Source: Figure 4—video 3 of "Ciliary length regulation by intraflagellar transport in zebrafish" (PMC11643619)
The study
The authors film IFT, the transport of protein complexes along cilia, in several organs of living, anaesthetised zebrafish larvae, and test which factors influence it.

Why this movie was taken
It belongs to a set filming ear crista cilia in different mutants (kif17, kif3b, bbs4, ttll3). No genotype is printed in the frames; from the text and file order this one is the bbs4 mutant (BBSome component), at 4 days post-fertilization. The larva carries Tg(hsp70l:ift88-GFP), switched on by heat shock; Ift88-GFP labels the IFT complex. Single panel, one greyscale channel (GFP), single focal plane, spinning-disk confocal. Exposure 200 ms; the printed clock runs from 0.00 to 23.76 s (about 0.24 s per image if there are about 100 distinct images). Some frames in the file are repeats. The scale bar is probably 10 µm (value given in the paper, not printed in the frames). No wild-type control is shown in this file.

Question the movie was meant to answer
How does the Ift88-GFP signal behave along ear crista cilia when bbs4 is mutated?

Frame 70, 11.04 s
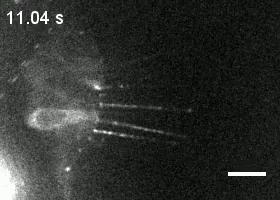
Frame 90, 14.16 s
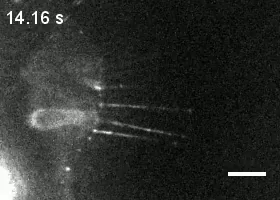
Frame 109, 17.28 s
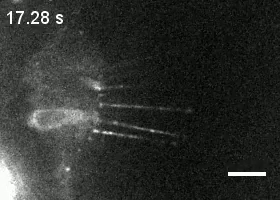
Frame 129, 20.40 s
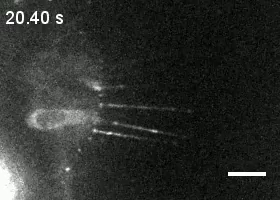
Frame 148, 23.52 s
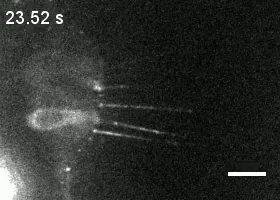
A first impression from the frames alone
A slow cluster brightens and compacts while the shaft beyond it looks depleted, like a moving traffic jam. From about 11 s an outward cluster becomes the brightest feature of this cilium. It advances slowly (about 0.24 µm/s in the notes) and looks more compact by about 20 s, with a dim shaft ahead and a brighter stretch behind by 22 to 23.8 s. Faster trains catching up behind a slow one would produce such a bright head with an empty stretch ahead. That would mean trains on one track cannot freely overtake, and large clusters could arise by merging in transit rather than loading at the base. Merging itself was not resolved; superposition with returning trains or a focus change could also brighten it.

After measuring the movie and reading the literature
A slow, brightening transport cluster in one cilium
In one sensory cilium of a fish larva, a slow packet of transport protein grew about three-fold brighter over ten seconds while a faster packet closed in behind it and then dimmed, but a merger of the two is not proven and would account for only part of the gain.

The strongest test came out against a simple merger. If one fast train had joined one slow train, the signal of the two together should stay level. Measured in a window holding both, it stayed near 190 until 14 s, then rose to 265-287 and to about 350, before falling to 232. A catch-up can therefore explain only part of the brightening. Whether the trains share a track cannot be tested in these one-colour data.

What is seen is one event, in one of three cilia measured, in one larva. Ift88-GFP marks the trains that carry material along cilia. A packet moves outward at 0.22 µm/s overall, gains three- to four-fold in local excess signal between about 11 and 20 s, and more than halves soon after. Whole-shaft signal and a static spot stay level, so focus and bleaching do not explain it. A faster ridge, 0.46 against 0.23 µm/s, closes from 10 px to 2.5 px behind by 14.6 s. It stands just above random lines of its speed, and it was chosen by eye. No track emerges ahead, but only 7-8 frames test that. The gain is a ramp, not steps, and the packet sped up after contact where a jam predicts it would not. A backward streak leaves near 20-22 s as the packet dims.

The 'empty road ahead' is mostly a permanent feature. Signal halves about 17 µm along the shaft, with a small sideways jump. A second, shorter cilium lying over the first, or a local end of the axoneme, could do this and would slow trains as a tip does; an earlier train stalled there too. Similar drops occur in other cilia, so this is not unique.

Slow trains are not special to bbs4: four of five kif17 cilia have medians of 0.24-0.34 µm/s, against none of twelve measured in the other four movies. These are single larvae, so animal condition is an open cause. Catch-up was not counted in those movies.

The paper plots what appears to be another cilium of this larva, reports mean speeds, and shows speed flat along the crista cilium. Its statistics do find a bbs4 speed difference that the text calls little. The nearest opened work describes trains jamming and remixing at the Chlamydomonas tip and head-on stoppages. What remains possibly new is a same-direction approach with brightening in a vertebrate cilium, seen once, cause untested. Two-colour or photoconverted trains in three dimensions would decide.

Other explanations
(1) Overlapping shorter cilium, or a local axonemal end, near px 65 (about 30%). For: amplitude halves within about 4 px, with a small sideways jump of the centreline in all thirds; an earlier train stalled at px 64 and a backward streak followed; near-parallel cilia are common. Against: by a simple drop ratio this step is not exceptional (B 1.95-2.43; all five kif17 cilia and others reach 2 or more) and its position by that measure shifts 66, 64.5, 59.5 px across thirds, the last affected by the cluster; most brightening occurs before px 60.
(2) Trains on different doublets lying within the 2-3 px resolution, never joining (about 15%). For: nine doublets exist. Against: they stay together about 8 s.
(3) Crossing with retrograde trains only (under 5%): crossings last about 1 s. They may add to the gain.
(4) Focus, bleaching, splice or scaling (under 5%): flat static spot and flat total.
(5) bbs4-specific defect (under 10%): kif17 cilia are equally slow; no control in this file.

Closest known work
Nearest opened: PMC5662288 (passages): in Chlamydomonas, trains jam at the tip, split, mix and leave as several retrograde trains. Same: accumulation then backward departure. Different: at the tip, not mid-shaft.
PMC11770126 (passages): in Chlamydomonas VashL mutants trains stop only at crossings with opposing trains. Same: interference in transit. Different: opposite directions, no brightening.
PMC4015504 (passages): Trypanosoma has slow and fast anterograde populations (1.5 and 2.4 µm/s), no visible collisions of opposite trains. Different: no catch-up in the passages returned.
PMC5451262 (search opening only): queueing and assembly at the base.
Left as possibly new: a same-direction approach with brightening in a vertebrate kinocilium, one event, joining untested.

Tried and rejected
Focus, bleaching, repeated frames: rejected. Drift: corrected. Depleted outer shaft as a sign of a jam: mostly rejected, the step pre-exists. Retrograde superposition as sole cause: rejected by duration. bbs4 specificity: not supported. My first statement that pair signal is conserved through contact rested on Gaussian fits with large errors near contact (standard error up to 72 on an amplitude of 49) and is withdrawn after a check. The speed detector uses a coarse grid and counts long tracks more than once; it reads 0.45-0.55 µm/s in wild type, below the paper's 0.68, so only relative values are used. In this larva it gives medians of 0.34 (A), 0.24 (B), 0.45 (C). The drop-ratio step test is confused by static spots and the tip in some cilia.

